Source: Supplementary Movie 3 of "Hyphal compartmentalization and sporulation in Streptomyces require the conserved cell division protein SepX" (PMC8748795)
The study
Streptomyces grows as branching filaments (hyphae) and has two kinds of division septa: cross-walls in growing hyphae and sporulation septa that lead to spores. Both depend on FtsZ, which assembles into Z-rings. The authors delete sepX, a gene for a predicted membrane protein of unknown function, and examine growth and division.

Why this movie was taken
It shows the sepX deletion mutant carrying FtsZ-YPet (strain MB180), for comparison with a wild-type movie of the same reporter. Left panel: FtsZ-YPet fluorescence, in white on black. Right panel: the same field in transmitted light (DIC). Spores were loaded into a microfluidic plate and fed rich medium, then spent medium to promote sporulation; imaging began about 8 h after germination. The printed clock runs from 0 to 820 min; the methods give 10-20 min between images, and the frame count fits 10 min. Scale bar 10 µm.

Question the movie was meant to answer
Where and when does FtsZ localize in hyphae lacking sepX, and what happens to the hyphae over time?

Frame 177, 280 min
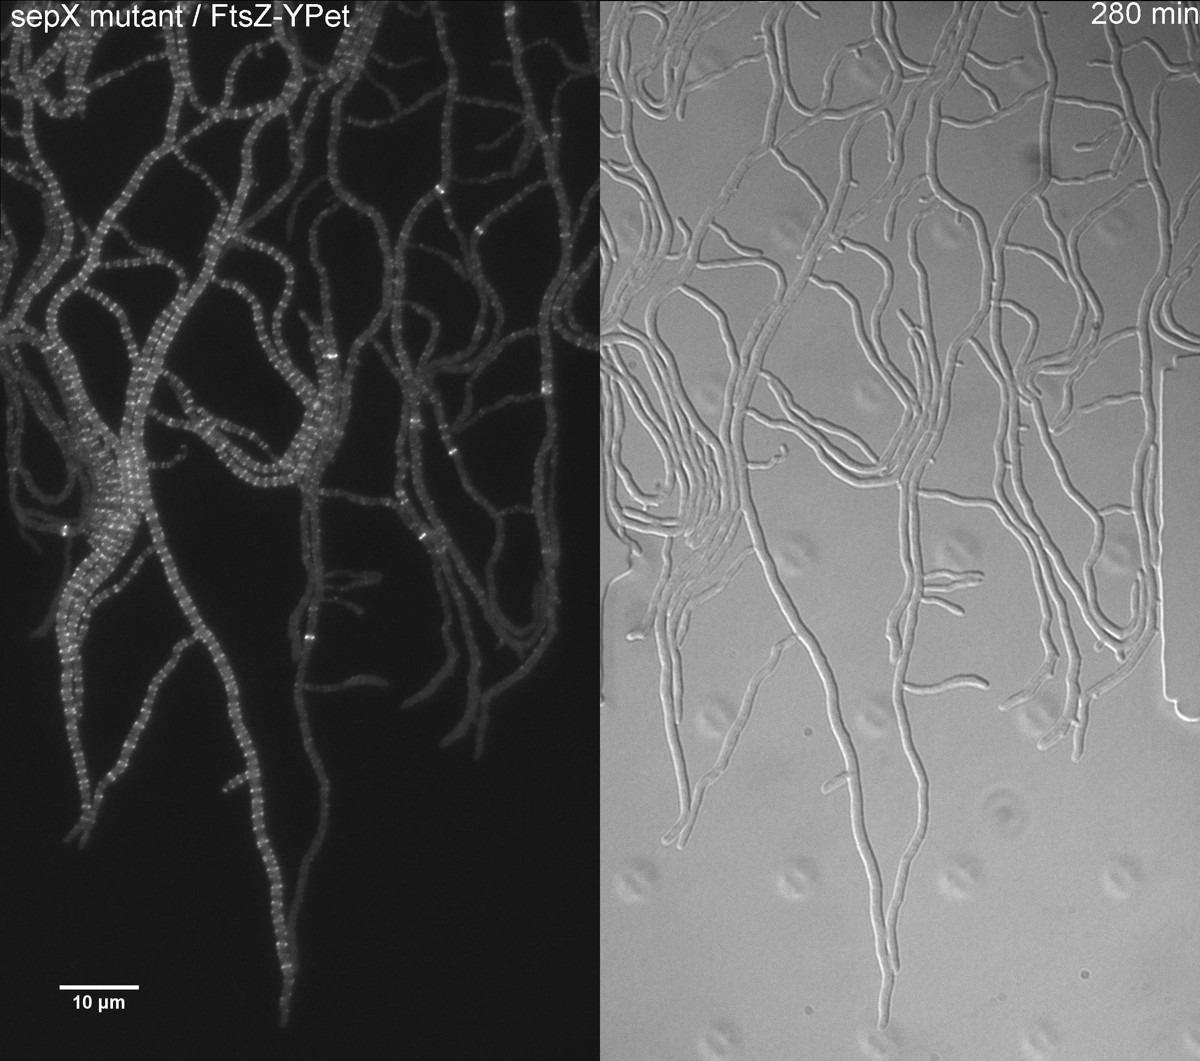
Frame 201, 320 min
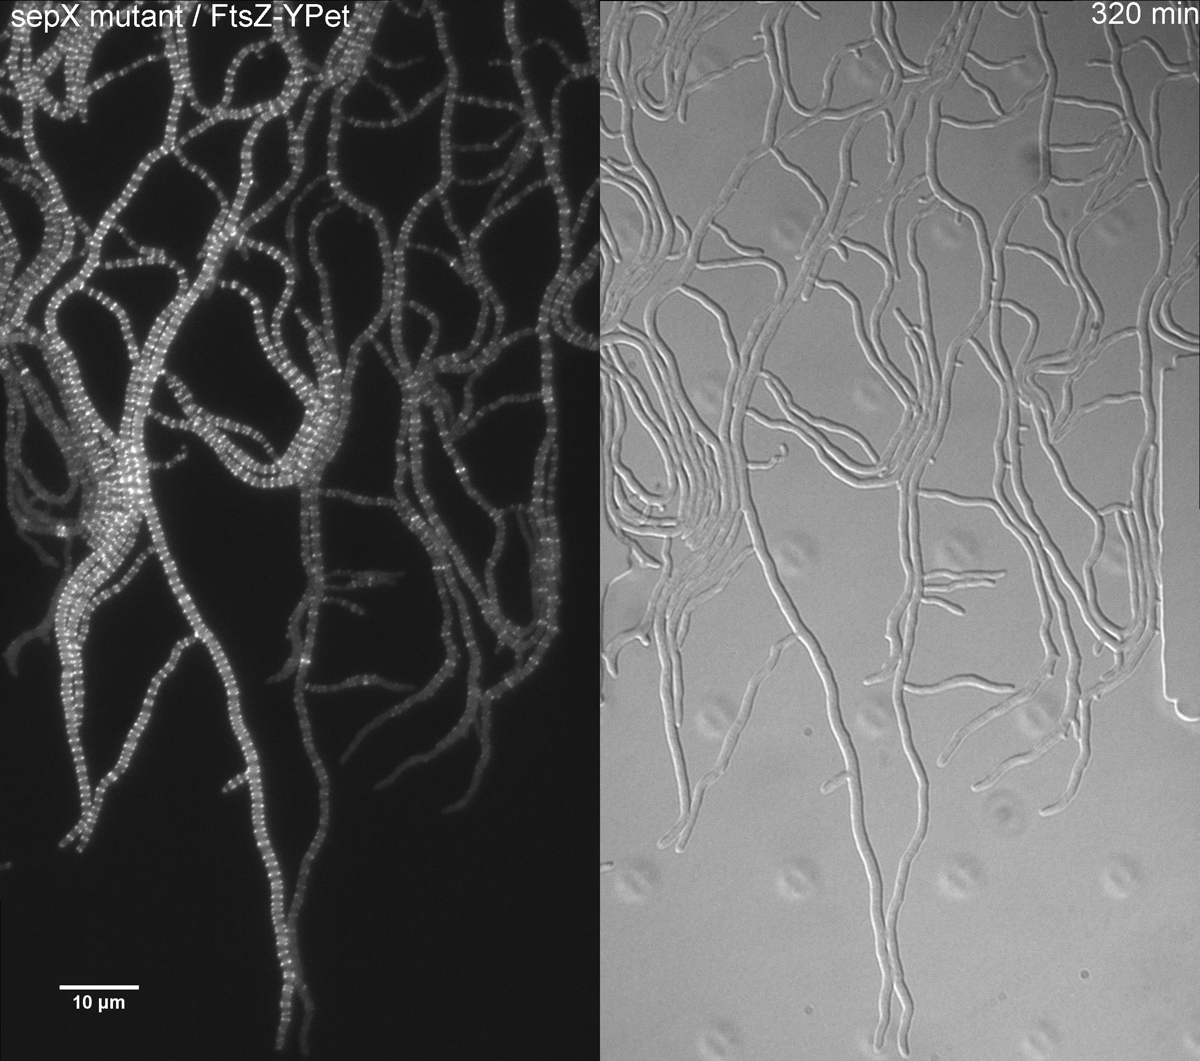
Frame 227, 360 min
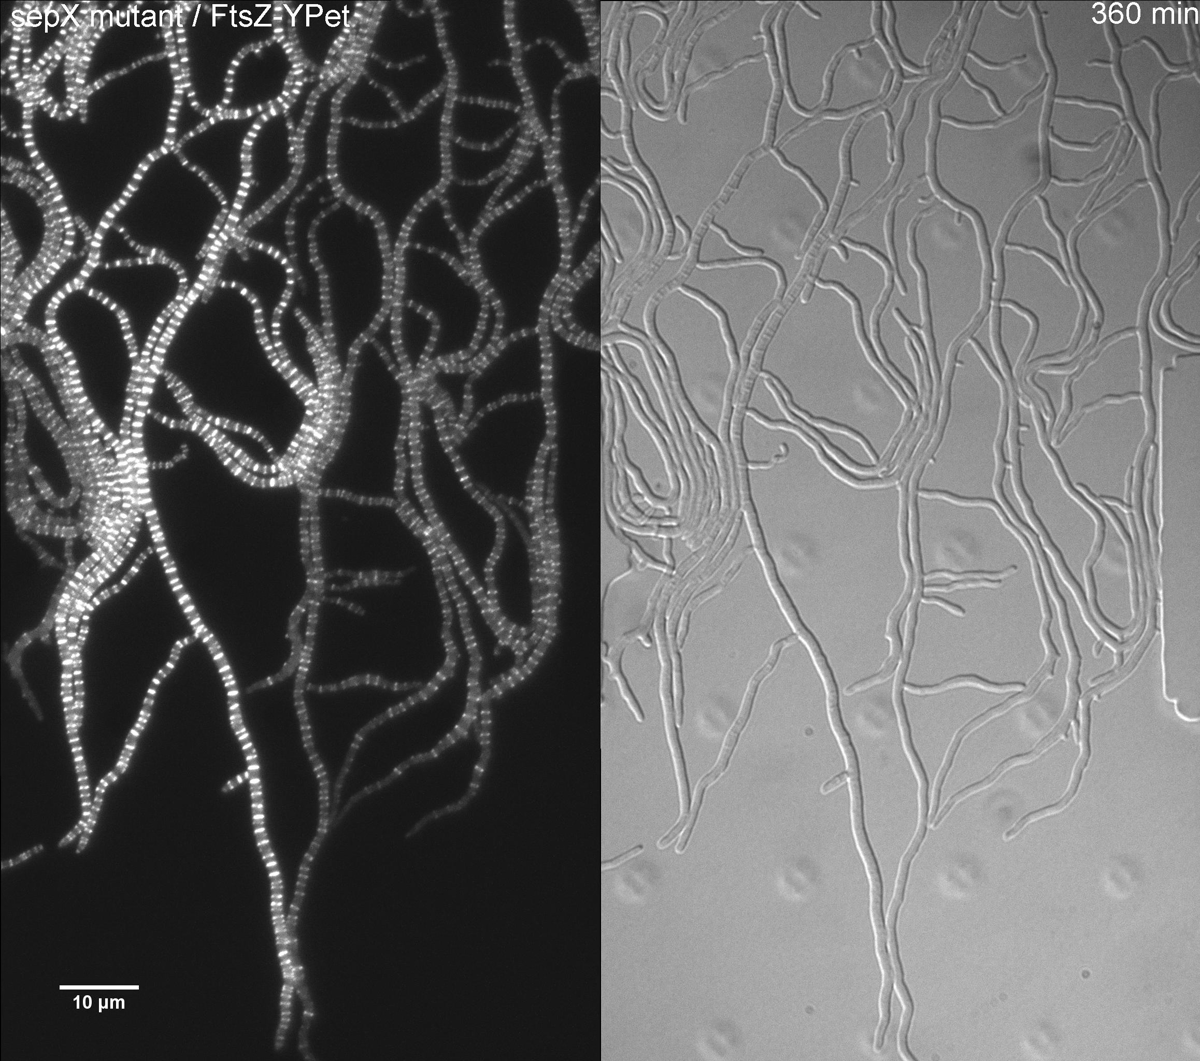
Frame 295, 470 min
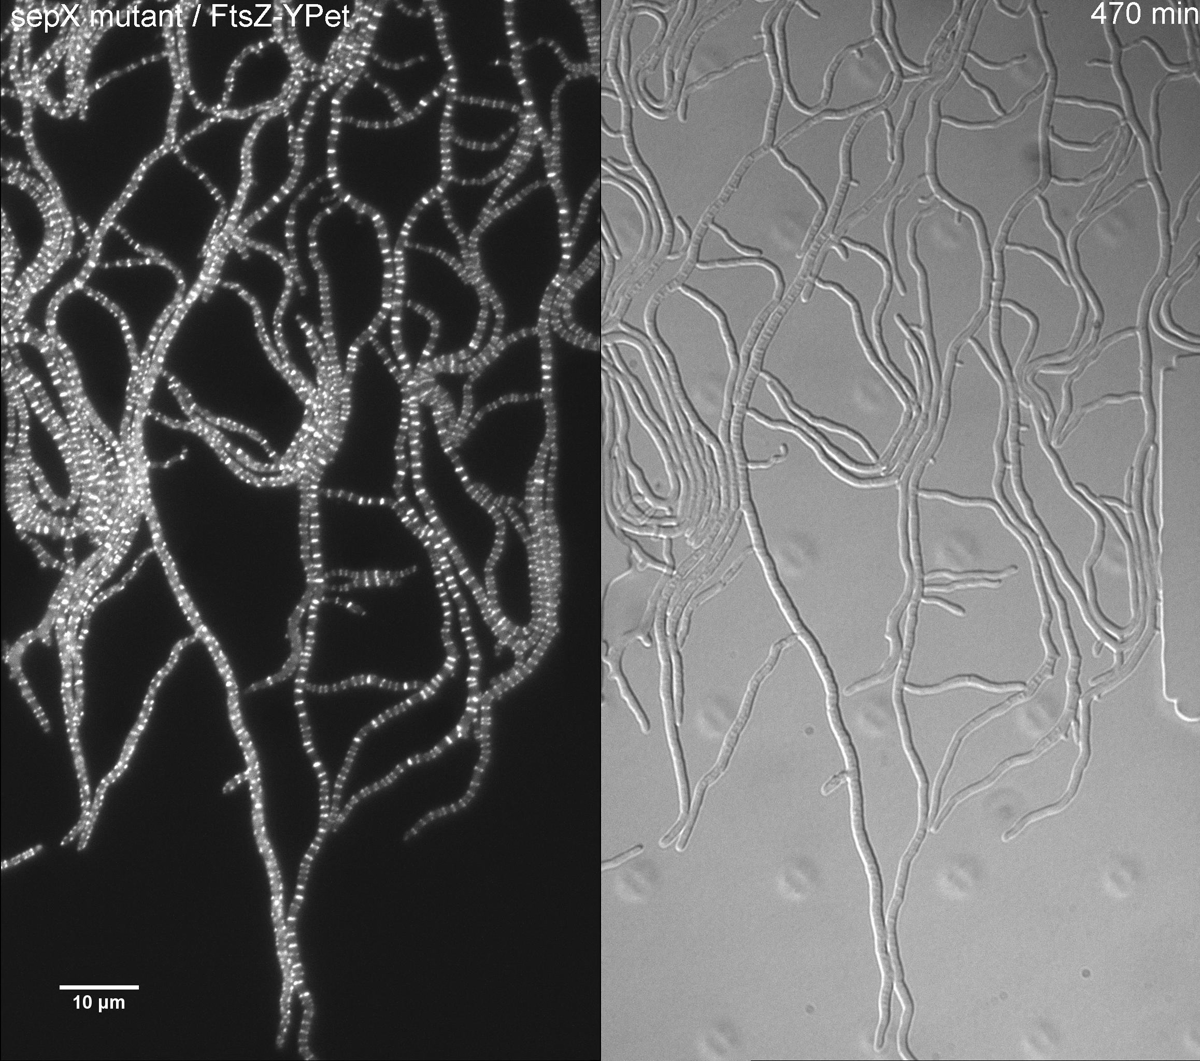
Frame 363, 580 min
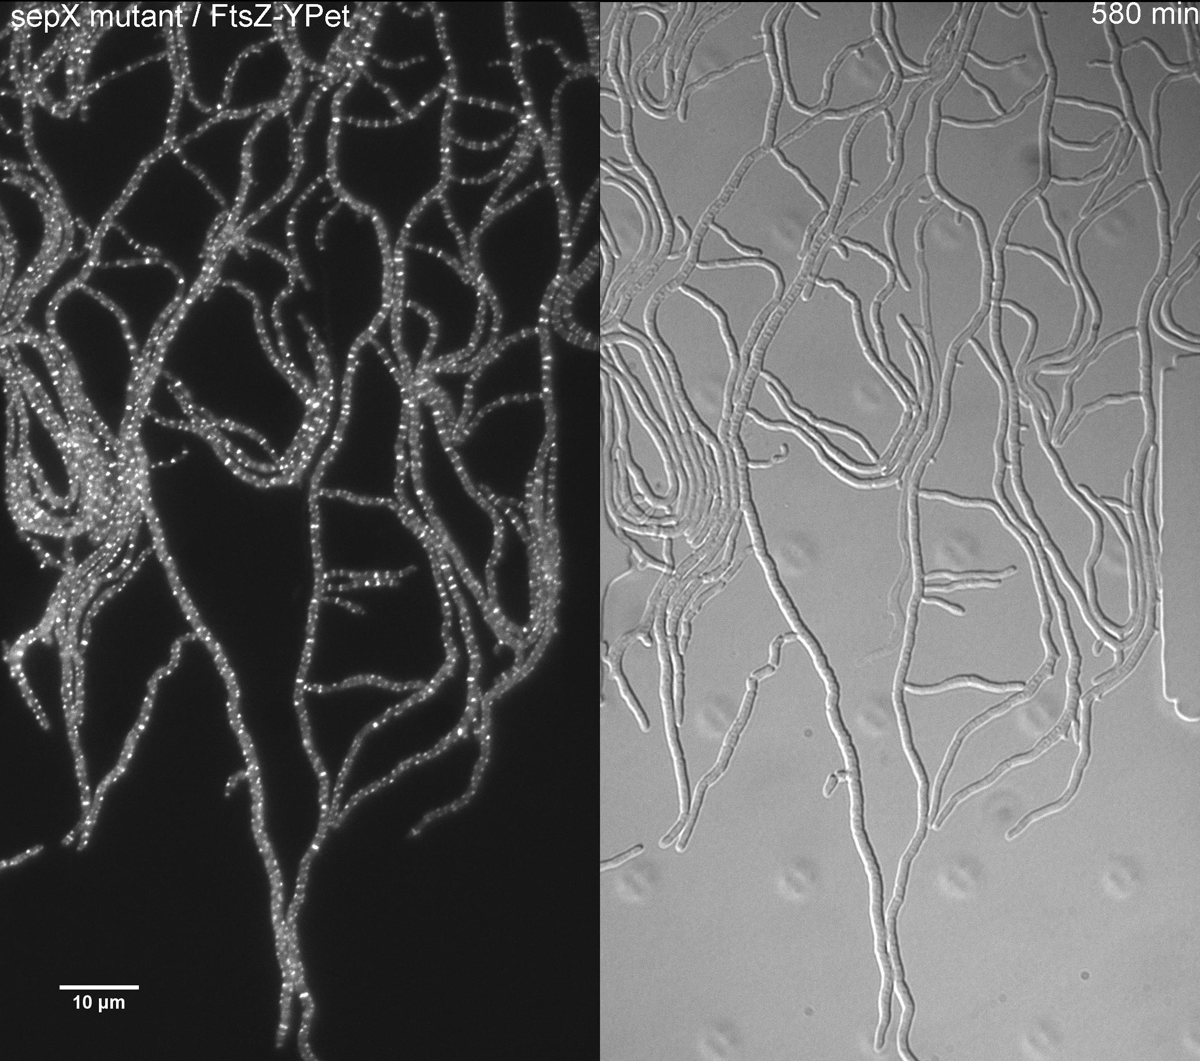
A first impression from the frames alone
Dim, late ladders coarsen into fewer strong rings, while bright early ladders keep their number as they mature. Seen: in late hyphae closely spaced faint bands resolve into fewer bright full-width bars between about 410 and 470 min, with a darker background and wider spacing. Early ladders brighten at 320-360 min with little change in band number. Late ladders also remain dimmer at a comparable stage. Inference: rings compete for a limited FtsZ pool, and low FtsZ favours winners. Loss of SepX may leave weak rings less stable, so final compartment length would depend on FtsZ level. This could help to explain uneven segment sizes.

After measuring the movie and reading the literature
Late division ladders sharpen, as early ones did
In one movie of Streptomyces lacking sepX, 4 of 6 late-forming ladders of the division protein FtsZ turned within about 20 minutes from dense faint bands into unequal bright rings, but 6 of 7 early ladders and 4 of 5 wild-type ones sharpened in much the same way, so coarsening is not special to dim, late ladders.

The tests that decide the reader's idea come out against it. If scarce FtsZ makes late, dim ladders coarsen, bright early ladders should not. They do. In 6 of 7 early hyphae band contrast jumps within 20 min at 310-350 min, and 7% of bands disappear by 40 min after the step; in 4 of 6 late hyphae it jumps at 410-450 min, and 8% of bands disappear over all six. Four of five wild-type hyphae sharpen too. Titrated ftsZ, the decisive test, cannot be done here.

What was seen in the late zone is real, but narrower than claimed. In the central trunk dense bands become bright, unequal bars between 410 and 440 min. DIC sharpness is constant and the early zone does not sharpen then, which excludes refocusing. Late hyphae are dimmer at the step. The fall in band number is small at every counting threshold, and the darker background holds in two hyphae only. Much of the apparent evenness of early ladders may be display saturation: late profiles, brightened and clipped, drop to early contrast.

Competition as a cause is not shown. Total fluorescence rises and local gains exceed losses about threefold in late hyphae. A brighter neighbour does not slow a ring. Rings farther from a neighbour do grow more, in late, early and wild-type hyphae alike, so local competition of a general kind stays possible, as does optical overlap of close bands. Dim, crowded bands were lost more often at the step in early and late mutant hyphae, though not with two other time alignments. The paper's Western blot shows more FtsZ in the mutant.

I also followed a lead of my own, a longer pause between arrest of the bands and sharpening in late hyphae. It depended on a restricted search. Rerun per hypha without it, 6 late against 7 early hyphae do not differ (p 0.47-0.94), and the values shift with the arrest threshold. I withdraw it.

What remains is timing in space: one part of this field sharpened at about 320-360 min, another at 420-460, with little between. This is two territories in one movie; connection between hyphae and any role of sepX are untested.

The paper shows uneven, slow and dim mutant rings in Fig. 4 and Supplementary Fig. 4, and unstable rings in the double mutant in Fig. 6, but does not split early from late hyphae. The nearest print sources are the sepH study, which suggests failed rings feed neighbours, and staged ladder maturation in S. coelicolor. I judge this an ordinary maturation step, of low interest.

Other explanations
1) Rings compete for limited FtsZ, low FtsZ picks winners (reader). Tests it needs: more coarsening at low FtsZ, conserved total, penalty from a bright neighbour, titrated ftsZ. Titration cannot be run here. The others: more coarsening when dim - against (early equal; the dimmest late hypha L5 barely changes); conserved total - against (local gain +0.162 v loss -0.057 late; +0.286 v -0.016 early; +0.507 v -0.020 WT); bright-neighbour penalty after own brightness - absent (late rho 0.01, p=0.91; early -0.12, p=0.23; WT +0.32, p=0.014). In its favour: relatively larger loss in late hyphae; growth rises with distance to the nearest band (late rho 0.19, p=0.045; early 0.22, p=0.022; WT 0.41, p=0.001), which fits local competition in all groups but also optical overlap, and is not specific to low FtsZ. Probability 0.12 for the low-FtsZ version. 
2) Display saturation hides early unevenness: shown sufficient for the contrast difference by simulation; not an explanation of timing. 0.6 as a contributor. 
3) Focus or illumination: rejected by constant DIC and two different step times, 0.03. 
4) A late-supplied divisome partner sets the condensation: untested, 0.2, compatible with the main explanation.

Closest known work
Nearest opened: PMC7968930 (opened, passages): WT and sepH FtsZ-YPet kymographs; proposes that FtsZ that fails to make a ring is free to join neighbouring rings, close to the reader's idea; notes dynAB mutants lose assembled rings. PMC8748795 (source, opened): slow, dim, uneven mutant rings. PMC2625393 (opened, passages): staged FtsZ maturation in S. coelicolor (dispersed, patches and filaments, foci, full ladders). PMC4852455 (opened, passages): S. venezuelae FtsZ-YPet ladder timing relative to growth arrest. What is left as new: only a description that, in this one mutant field, ladders sharpen in two spatial groups about 100 min apart, the later one dimmer.

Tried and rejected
Longer arrest-to-sharpening lag in late hyphae: my own lead, rejected as stated after the unrestricted per-hypha rerun. Four of six late hyphae do give 50-100 min at threshold 0.5 against 20-60 in 7 early, but L5 and L7 give negative values because their largest rise comes before arrest, and at threshold 0.7 the four give 20-50 (raw measure) or 10-50 (normalised) against early 10-50. In WT, W4 gives 80-130, against 10-30 in the other four. 
Focus, drift, repeated frames. One FtsZ level that triggers sharpening: rejected, late hyphae sharpen at lower signal. Fewer rings as an effect of one count setting: small at all four. Paths L3 and E7 dropped before counting: L3 left the hypha, E7 was short and unclear. Terminal segments in DIC could not be matched to rings. Titrated ftsZ and true linear intensities are not available.

